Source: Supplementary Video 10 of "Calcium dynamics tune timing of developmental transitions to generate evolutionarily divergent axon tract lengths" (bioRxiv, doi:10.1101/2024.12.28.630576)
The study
The authors grow human and mouse brain organoids from embryonic stem cells, cut them into slices, and compare the timing of axon growth and calcium activity. They use drugs to test the role of L-type voltage-gated calcium channels.

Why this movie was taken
It is the last of three recordings of day 96 human organoid slices (Videos 8-10): before treatment, after 1 h in 10 µM nimodipine (an L-type channel blocker), and here about 3 h after the drug was replaced with plain medium. Cells carry the calcium sensor GCaMP7f (AAV, synapsin promoter; brighter when calcium rises). One panel, single plane, false colour; there is no colour key, but it appears to run from dark blue (dim) to yellow-white (bright). About 1 frame per second; printed clock 0 to 240 s. Scale bar 50 µm. The cell line is probably H9 (the default for human organoids). No treatment label is printed; whether the three videos show the same field is not stated.

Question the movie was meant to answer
What calcium activity, if any, is seen in the slice after the drug is washed out, and where and when?

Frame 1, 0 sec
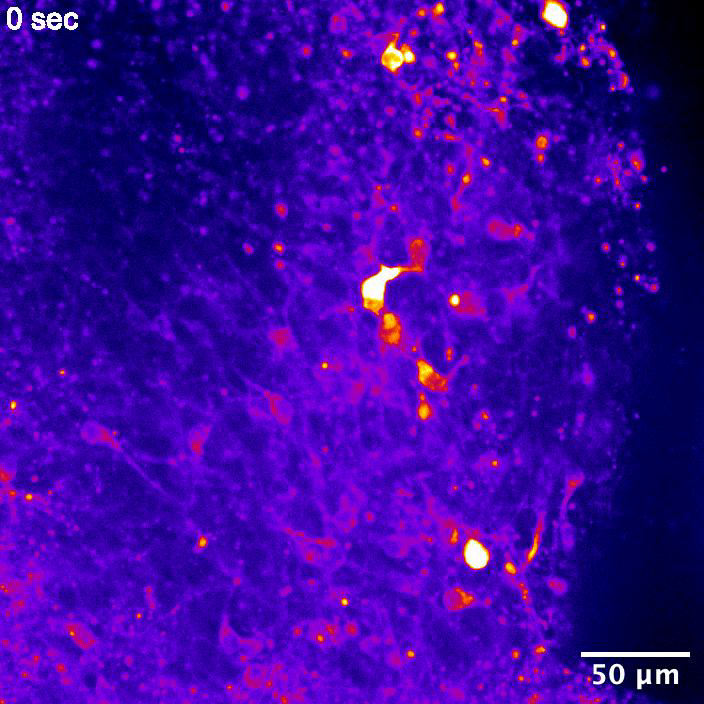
The tissue is the rim of a living human brain organoid slice, where neurons expressing GCaMP7f from the synapsin promoter lie within a dense felt of their own axons and dendrites. In neurons this young, depolarisation opens voltage-gated calcium channels; L-type channels carry a sustained share of that entry into the soma, and pumps and exchangers then clear the calcium over seconds. GCaMP7f follows the rise and fall, so firing appears as a soma brightening and fading, and coupled firing as several somata doing so together. Nimodipine blocks L-type channels, and after about 3 h in plain medium the question is whether such transients occur.

At time zero most labelled neurons sit at low signal, such as the dim somata with tapering processes deeper in the slice, consistent with resting calcium. A few are far brighter: a chain of neighbouring cells near the middle, one with a thick process, and isolated rounded bodies near the edge. One frame cannot say whether these are mid-transient, heavily loaded with sensor, or calcium-overloaded and dying; the smooth, saturated round ones are probably unhealthy. The small puncta along the rim may be varicosities or debris from cutting. Only change over time will identify active cells.

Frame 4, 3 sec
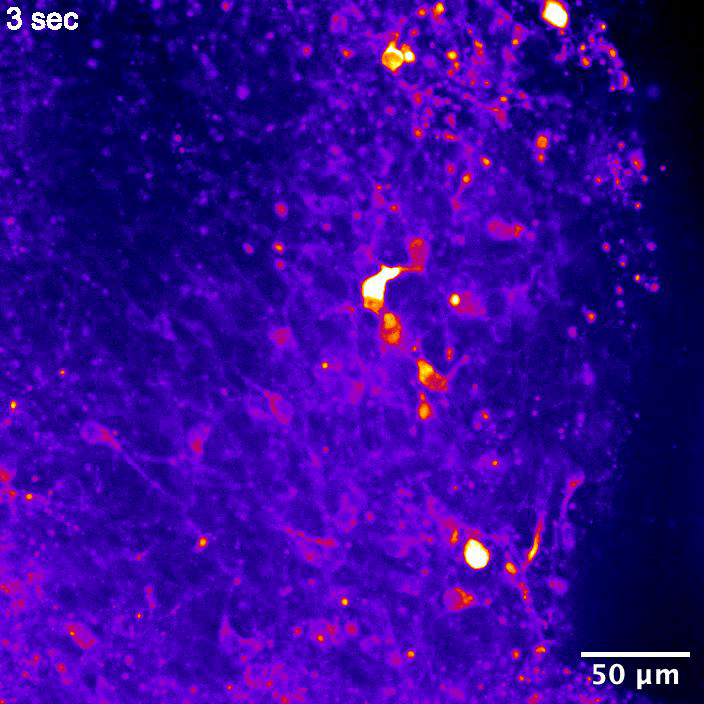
A few cells already seem to be clearing calcium when the recording opens. A soma at the upper rim dims from near the display ceiling, and a faint process-bearing cell toward the slice edge loses about a quarter of its signal. The thin bridge leaving the brightest chain cell weakens too. Falls confined to single cells suggest that calcium entry had just ended there and that pumps and exchangers are lowering calcium. With no rise captured and only 3 s to go on, these could still be small fluctuations.

The neuropil, the felt of axons and dendrites, also dims by a few per cent, but it does so almost evenly across the slice. An even loss fits early bleaching or a change in illumination better than the end of a shared burst, so there is no good sign of population activity.

The unsaturated cells of the chain hold nearly steady, which makes a brief, decaying transient unlikely there and favours heavy sensor loading or sustained high calcium. The brightest chain cell and the round bodies sit at the display ceiling, so changes in them would be hidden. Activity after washout needs a rise that can be seen to start.

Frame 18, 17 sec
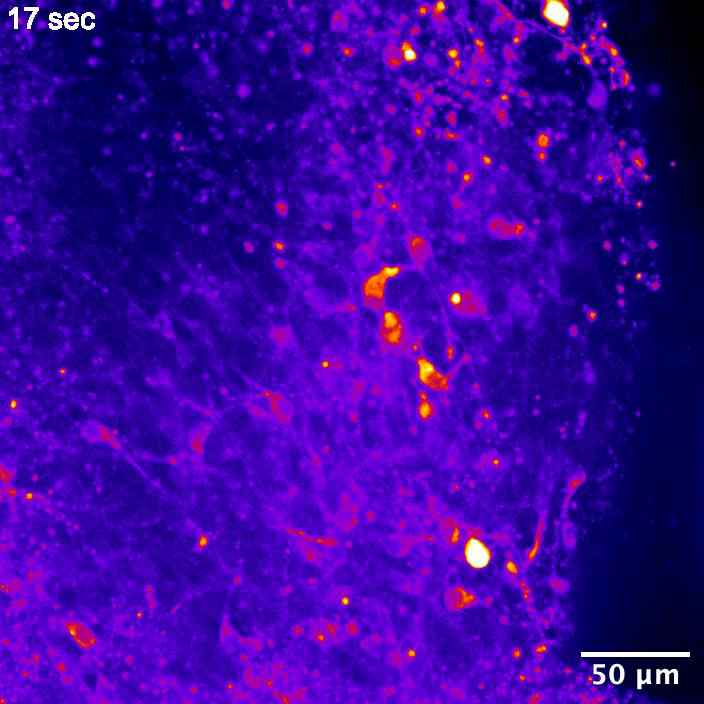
Individual neurons are now clearing calcium or taking it up, each on its own schedule, so somatic calcium transients do occur after washout. The upper-rim soma that was dimming at the start falls to a low level by about 13 s. The brightest cell of the central chain leaves saturation at about 5 s and reaches a moderate level by about 16 s, together with its thin process. Its neighbours barely change, which argues against bleaching or focus drift, so both cells were already in a transient when recording began.

Meanwhile a neuron deep in the lower slice, already visible at 0 s, brightens modestly over about 10 s and stays raised. A previously almost invisible soma near the upper rim lights up at 8–9 s together with a long thin neurite running along the rim, as expected when depolarisation spreads through one cell. The decays take roughly ten seconds, whereas GCaMP7f's own off-time in other neurons is well below a second (PMC10060165), so calcium probably stays high through continued firing or slow extrusion. L-type entry may contribute, but this recording alone cannot show that. The staggered timing gives no sign of a slice-wide synchronous event.

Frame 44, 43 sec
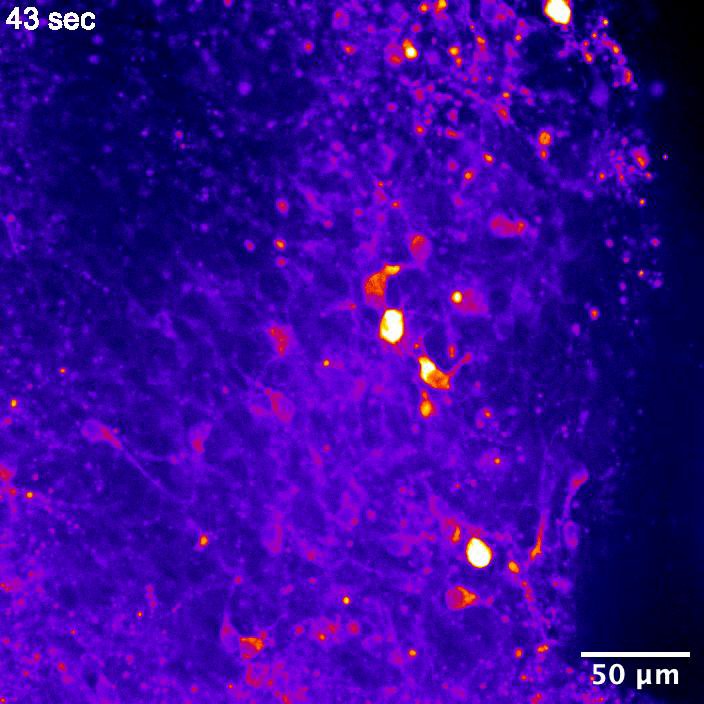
Neurons in this slice keep firing separate calcium transients, and the cells differ in how long calcium stays up. The middle cell of the central chain starts rising by 26 s, saturates GCaMP7f by 30 s and stays there to 43 s. Such a plateau probably reflects sustained firing or depolarisation, or slow clearance; L-type entry could help, but this movie cannot separate them.

Its lower neighbour stays at its earlier level until 34 s, then flares by 39 s along with its thin neurites and is already falling at 43 s. Calcium in soma and neurites together suggests depolarisation spread through the cell. The several-second lag is too long for a single synaptic delay, and the upper chain cell does not join, so coupling is unproven. These changes weaken my earlier reading of steadily overloaded chain cells.

Elsewhere, a soma above the chain peaks near 26 s and recovers by about 39 s, the deep lower neuron returns to baseline, and another lower soma lights up by 39 s. The neuropil shows no shared rise.

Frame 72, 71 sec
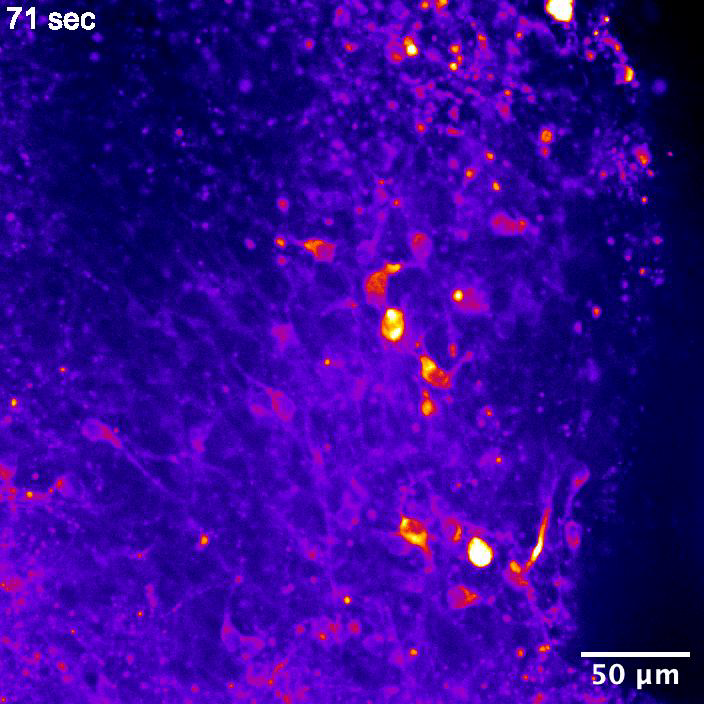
Calcium activity spreads to further neurons while earlier ones recover or fire again, so single cells still act on separate schedules. A lower neuron near the edge, barely distinguishable through 52 s, lights up at 55–57 s with its short processes and stays high to 71 s. A slender process beside it was already rising by 48 s and holds, and a small soma at its base brightens with it. The overlap with the lower neuron could reflect shared input, but one pairing cannot show a connection.

Other cells fire more briefly. Up and to the left of the central chain, an elongated cell peaks near 48–50 s and fades by 57 s. The soma above the chain that rose near 26 s fires again, more strongly, from 54 s to about 67 s, so one neuron can repeat within half a minute with a different amplitude. A soma left of the chain rises sharply from 66 s to a peak near 69 s.

The middle chain cell drops slowly from saturation, making permanent calcium overload unlikely. Its plateau of over 20 s suggests prolonged entry or weak extrusion; how much L-type channels contribute remains open. The neuropil again shows no shared rise.

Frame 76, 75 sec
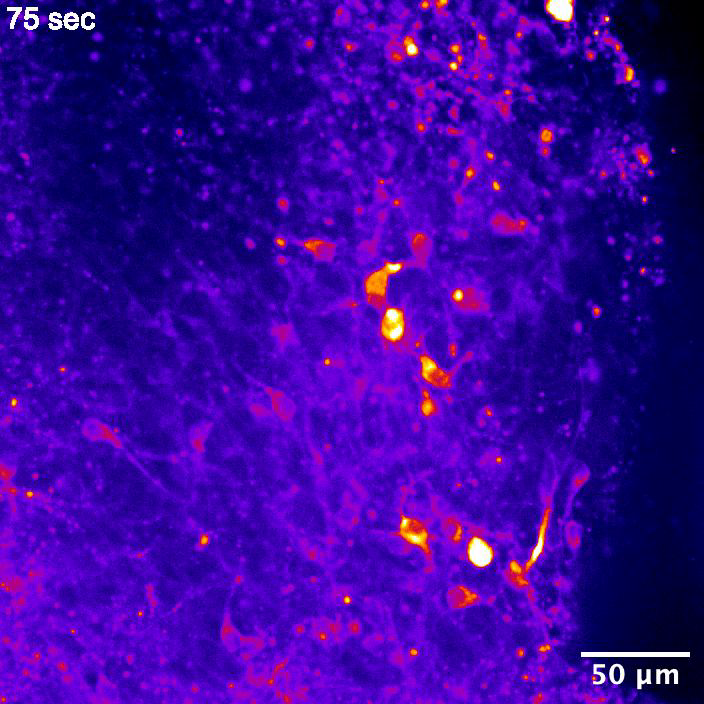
The upper cell of the central chain, quiet since it cleared its calcium in the first seconds, starts a second transient. Its soma holds steady through 74 s, then GCaMP7f brightens throughout the soma and the adjoining bright cap within one second. So abrupt a rise across the cell suits a burst of action potentials opening voltage-gated calcium channels better than slow calcium loading, though release from internal stores could add to it. The middle chain cell remains high, its decline apparently stalled, and the lower one barely changes. Chain cells thus still fire seconds to tens of seconds apart, and adjacency alone does not show coupling.

The soma left of the chain dips after its sharp rise and begins to recover at 75 s, so its calcium is fluctuating within one episode, as separate bursts of firing would produce. A soma deep in the slice, far from the chain, dims over the same seconds. The lower neuron and the slender process near the edge stay raised, extending their plateaus, while the neuropil shows no shared surge.

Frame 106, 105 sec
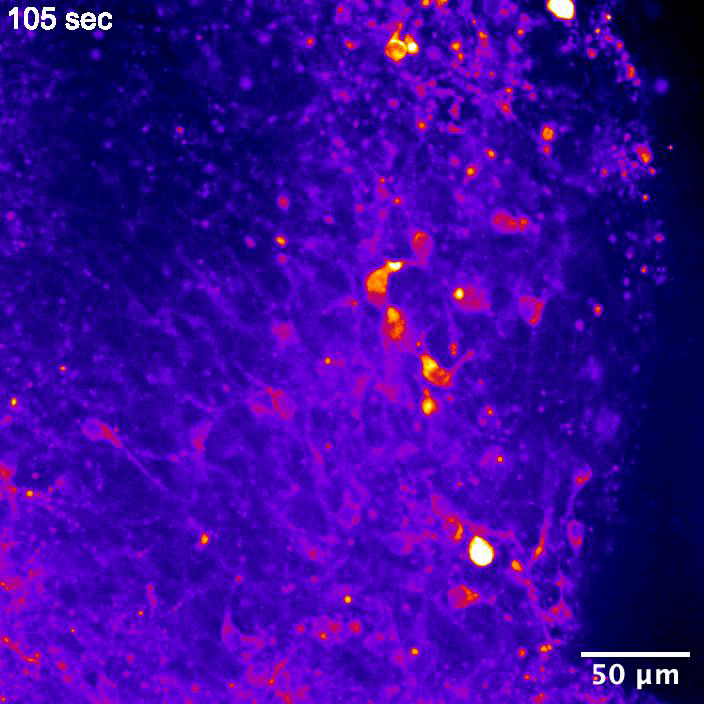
The upper chain cell completes a long calcium plateau: its soma and bright cap saturate GCaMP7f by 77 s, stay there through 95 s, then fall by 105 s to about their 75 s level. Calcium therefore climbs within two seconds, is held for nearly 20 s, then clears over roughly 10 s, as sustained firing or depolarisation would produce. L-type entry could support the plateau, but this movie cannot show it. Fine neurites reaching toward the upper rim light up within a second or two of the soma, probably this cell's own arbor.

The short bridge from the cap brightens with the soma. The soma at its far end rises a little at first and makes its main jump only at 81 s, about 5 s after the chain cell saturated; both fade by 105 s. That delay argues against glare or one continuous cell and fits a contact or coupling between neighbours. The middle chain cell resumes its decline and does not join.

The lower neuron drops by 80–83 s, but the slender process beside it holds until about 85 s, weakening the shared-input idea. The deep lower neuron active at the start flashes at 81 s and is back down by about 85 s. A soma right of the chain rises from 91 s, and the upper-rim soma that cleared at the start fires again from 101 s. The neuropil shows no common surge.

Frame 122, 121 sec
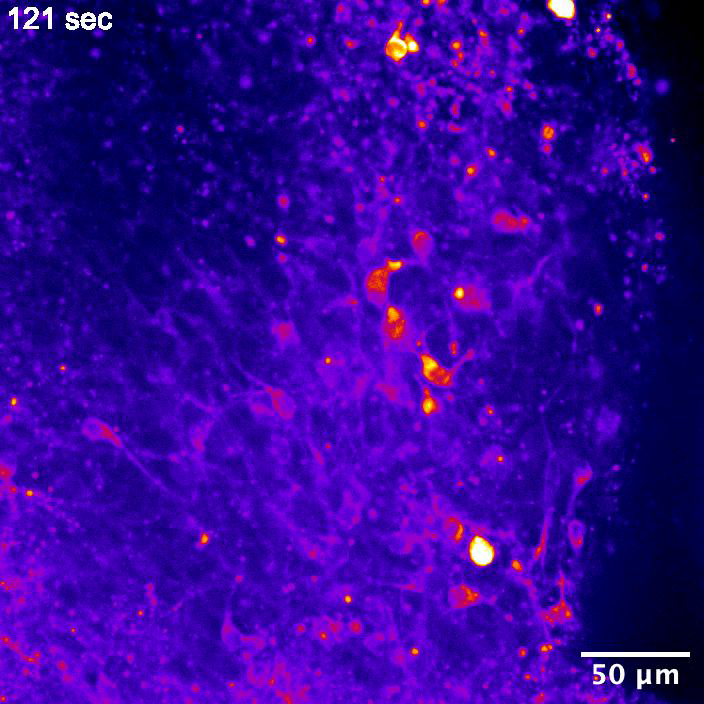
The slice's calcium activity keeps shifting between individual cells. The upper chain cell clears calcium further, mostly by 108–112 s, then levels off, so after its plateau it settles at a moderate level and not at a dim baseline; heavy sensor loading or still-raised calcium could explain that. The middle and lower chain cells barely change.

The soma right of the chain ends an elevation of over 20 s: it holds through about 112 s and merges with the neuropil by 116–119 s. A fall over several seconds is similar to the lower neuron's earlier decay, which suggests that calcium entry stops and ordinary clearance follows. As it fades, a thin oblique neurite just rimward of it brightens within one second at 115 s and stays up to 121 s. This is the process-bearing structure that dimmed in the first seconds of the recording, so it is probably a second transient in a cell of its own; nearby cells stay steady, which makes a local focus shift unlikely.

The upper-rim soma climbs a little further to about 112 s and stays high, while the slender process beside the lower edge continues its slow fade. The neuropil still shows no shared surge.

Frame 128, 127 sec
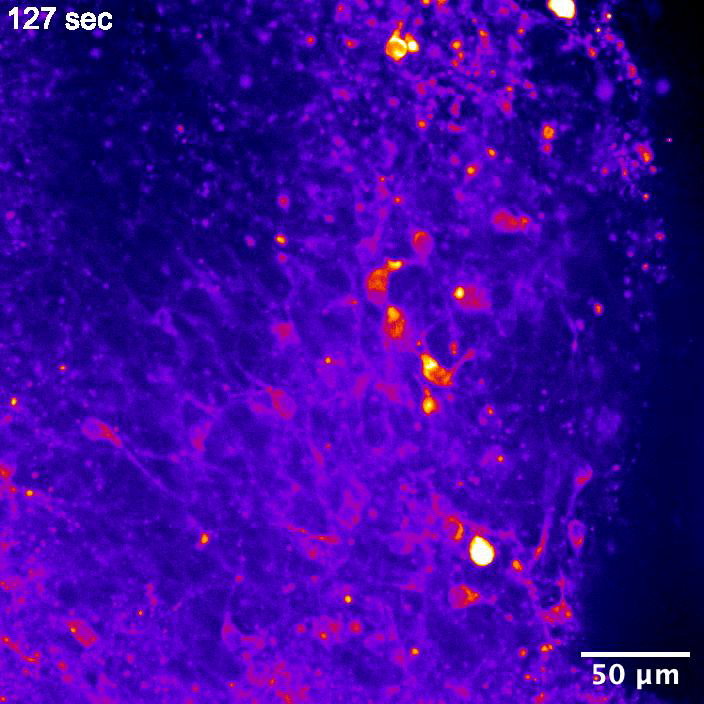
The deep lower neuron fires again: its GCaMP7f signal is low through 125 s, then fills the soma by 126 s and holds to 127 s. This is the cell that was raised during the first 35 s and flashed at 81 s, so one neuron produces both brief and long transients. A rise within about a second fits a burst of action potentials opening voltage-gated channels, though the channel type cannot be read from this. A thin process to the right of it, also bright in the first 20 s, brightens from about 122 s. It lies more than 100 µm away with no visible link, so the near coincidence is probably chance.

The oblique neurite right of the chain fades from about 124 s while the somata beside it stay steady. Having lasted roughly 10 s, it looks more like a transient in one cell's process than a focus change. As it fades, a fine branched neurite toward the edge shows faintly. The upper-rim cell that lit up at 8–9 s comes on again from about 122 s, its blurred, probably out-of-plane soma and its long rim neurite brightening together once more.

The three chain cells stay level, and the neuropil shows no shared rise.

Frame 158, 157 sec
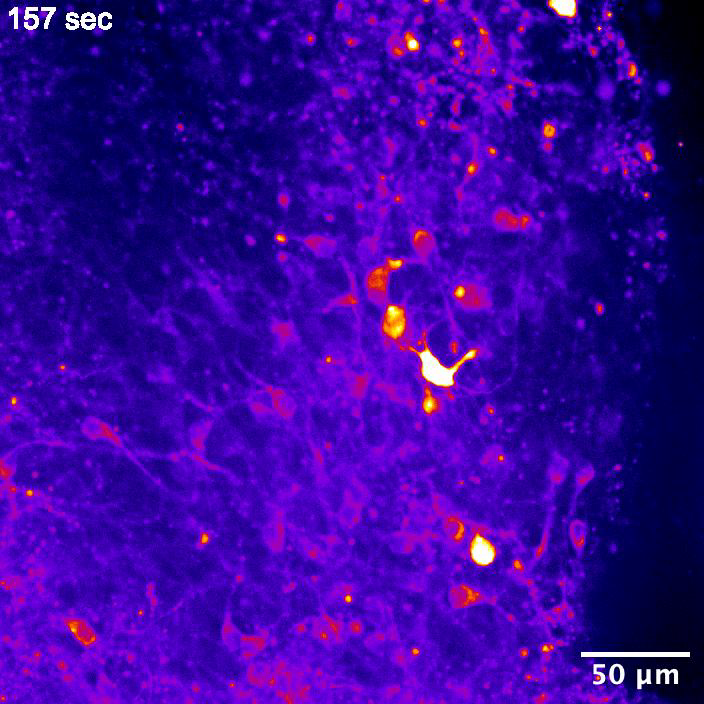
The lower chain cell enters its second, much longer calcium transient, showing that one neuron can fire repeatedly and vary how long calcium stays high. Its GCaMP7f signal is near its earlier level at 135 s, jumps within a second at 136 s, saturates by 142 s and stays there to 157 s. Calcium fills its short processes too, and a long fine neurite curving toward the edge, probably its axon, is clearest near 142 s. Repetitive firing or sustained depolarisation would explain this; L-type entry may contribute.

The middle chain cell is level through 152 s, then brightens by 157 s. Earlier it led and the lower cell followed, so the reversed order and long lag argue against a fixed relay.

The upper-rim soma clears its calcium by about 142 s, while the deep lower neuron sustains its rise for some 30 s. An oblique process above the chain is bright from 130 to 143 s. The elongated cell up and to the left of the chain fires again from 136 s and is down by 149 s, just as the soma left of the chain starts a new episode with uneven, flickering peaks. At 149–151 s, long neurites deep in the slice, a nearby soma and a soma at the edge about 130 µm away light up within about two seconds of each other and stay up. That is a closer match than most pairs here, but there is no neuropil-wide surge.

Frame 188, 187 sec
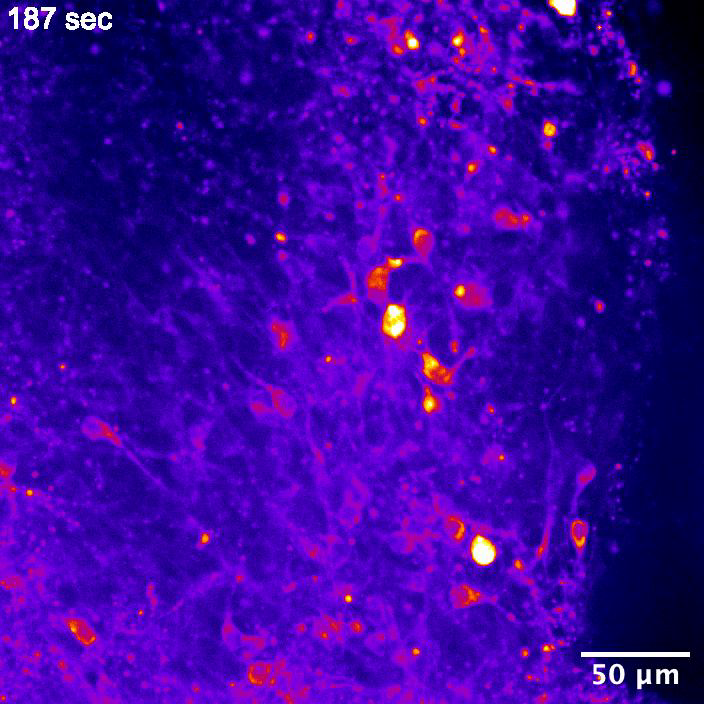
The middle chain cell joins the lower one in a long second calcium transient, so both neurons are active together for a while but end separately. The middle soma saturates GCaMP7f by about 162 s and stays bright through 187 s. The lower cell holds its plateau to about 170 s, then its soma and processes fall over the next 10 s. In all its calcium was high for nearly 40 s, which fits firing or depolarisation that stops and is followed by clearance; L-type entry remains a possible contributor.

Between about 167 and 174 s several other signals also end: the deep neurites and nearby soma, the edge soma that had risen with them, the soma left of the chain, and the soma above it, which had been up since 159 s. A focus shift is unlikely, because fine detail in the slice stays equally sharp and other cells are brightening. Shared loss of input is possible, but with so many cells active such a cluster could also arise by chance.

Elsewhere activity is staggered. A soma deeper beside the chain fires again from 162 s, peaks near 173 s and declines. A lower soma that fired near 40 s repeats from 158 to 180 s, its neighbour follows from 171 s, and an edge cell brightens by 187 s. No neuropil-wide surge appears.

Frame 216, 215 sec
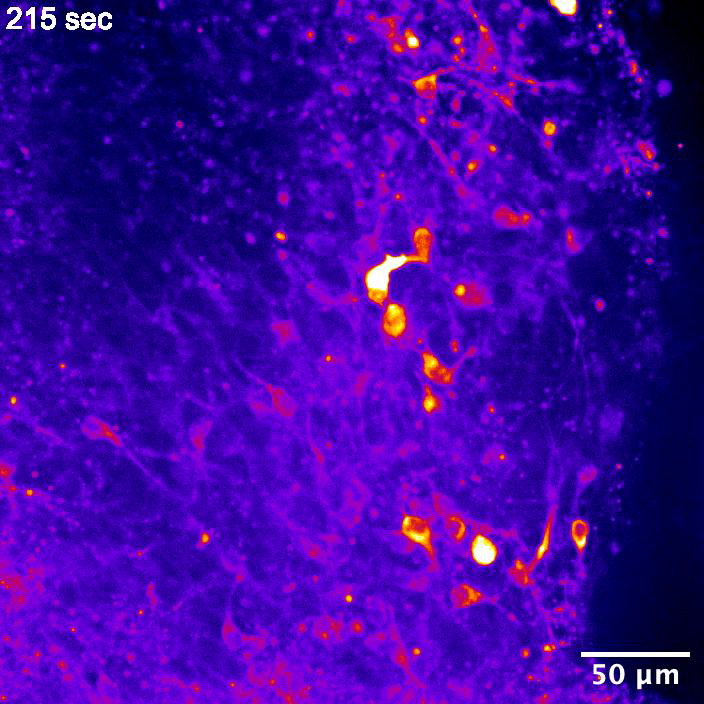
The upper chain cell begins another long calcium plateau, the second whose start is recorded. It is low at 194 s; by 196 s its soma and cap saturate GCaMP7f and they hold to about 215 s. Fine neurites toward the upper rim light up with it again, supporting the view that they are its arbor. The bridge and far soma also rise again. The bridge is brighter than during the earlier plateau, yet the far soma is not, so the two do not scale together as glare or one continuous cell would predict; a repeated contact or coupling fits better. The middle chain cell meanwhile clears calcium gradually and the lower one stays level, so the chain still does not act as a unit.

An upper-rim neuron with processes rises from about 190 s and a branched neurite near the edge from 196 s. Over the same seconds two deep lower somata fade, one of them ending an elevation of more than 70 s. Shared input could time the rises, but chance cannot be excluded. The lower neuron beside the saturated body, which held a plateau from 56 s, does so again from 188 s. The slender edge process fires again from about 202 s, and a new soma near the edge right of the chain switches on at about 205 s. The neuropil still shows no slice-wide surge.

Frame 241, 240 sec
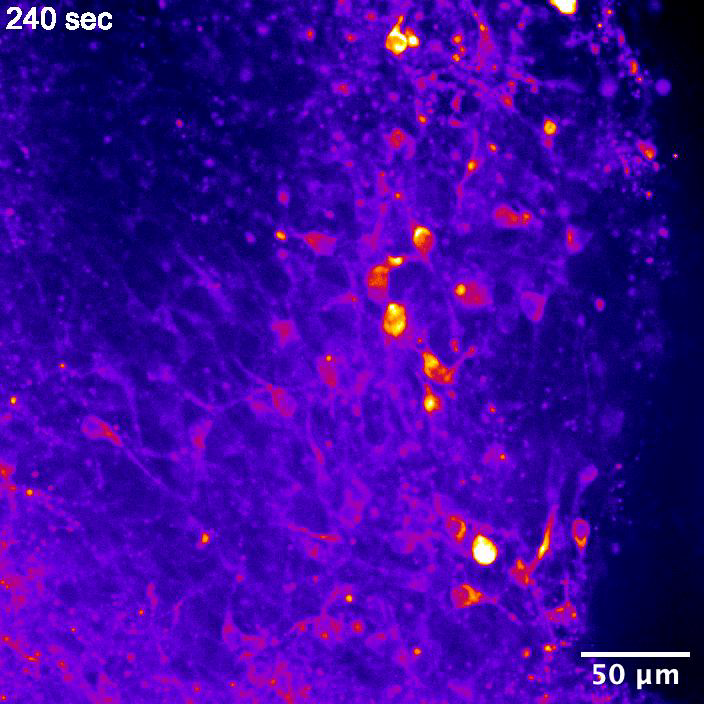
The upper chain cell ends its plateau after more than 20 s: its soma and bridge begin to fade by 219 s, and it returns by 228 s to a moderate level like the one after its earlier plateau. The far soma first dims with it, then brightens from about 228 s to the end while the chain cell and bridge stay low. That independent rise favours a separate neighbour. The middle chain cell brightens modestly again from about 219 s.

Activity keeps moving elsewhere. Within 218–219 s the upper-rim soma, the out-of-plane rim soma and the soma right of the chain all begin to rise; the first nears the display ceiling by 228 s and all hold. The oblique process above the chain and the branched edge neurite fade at 222–226 s, but with the slice equally sharp and other cells switching on, these look like transients ending more than a focus change. The lower neuron beside the saturated body clears by 228 s, the soma above the chain switches on at 227 s and stays up, and the soma deeper beside the chain flares briefly at 232 s.

About 3 h after washout, neurons thus show frequent, staggered, often repeated transients lasting from seconds to over a minute, without a slice-wide surge. Whether this is recovery from nimodipine needs comparison with Videos 8 and 9.

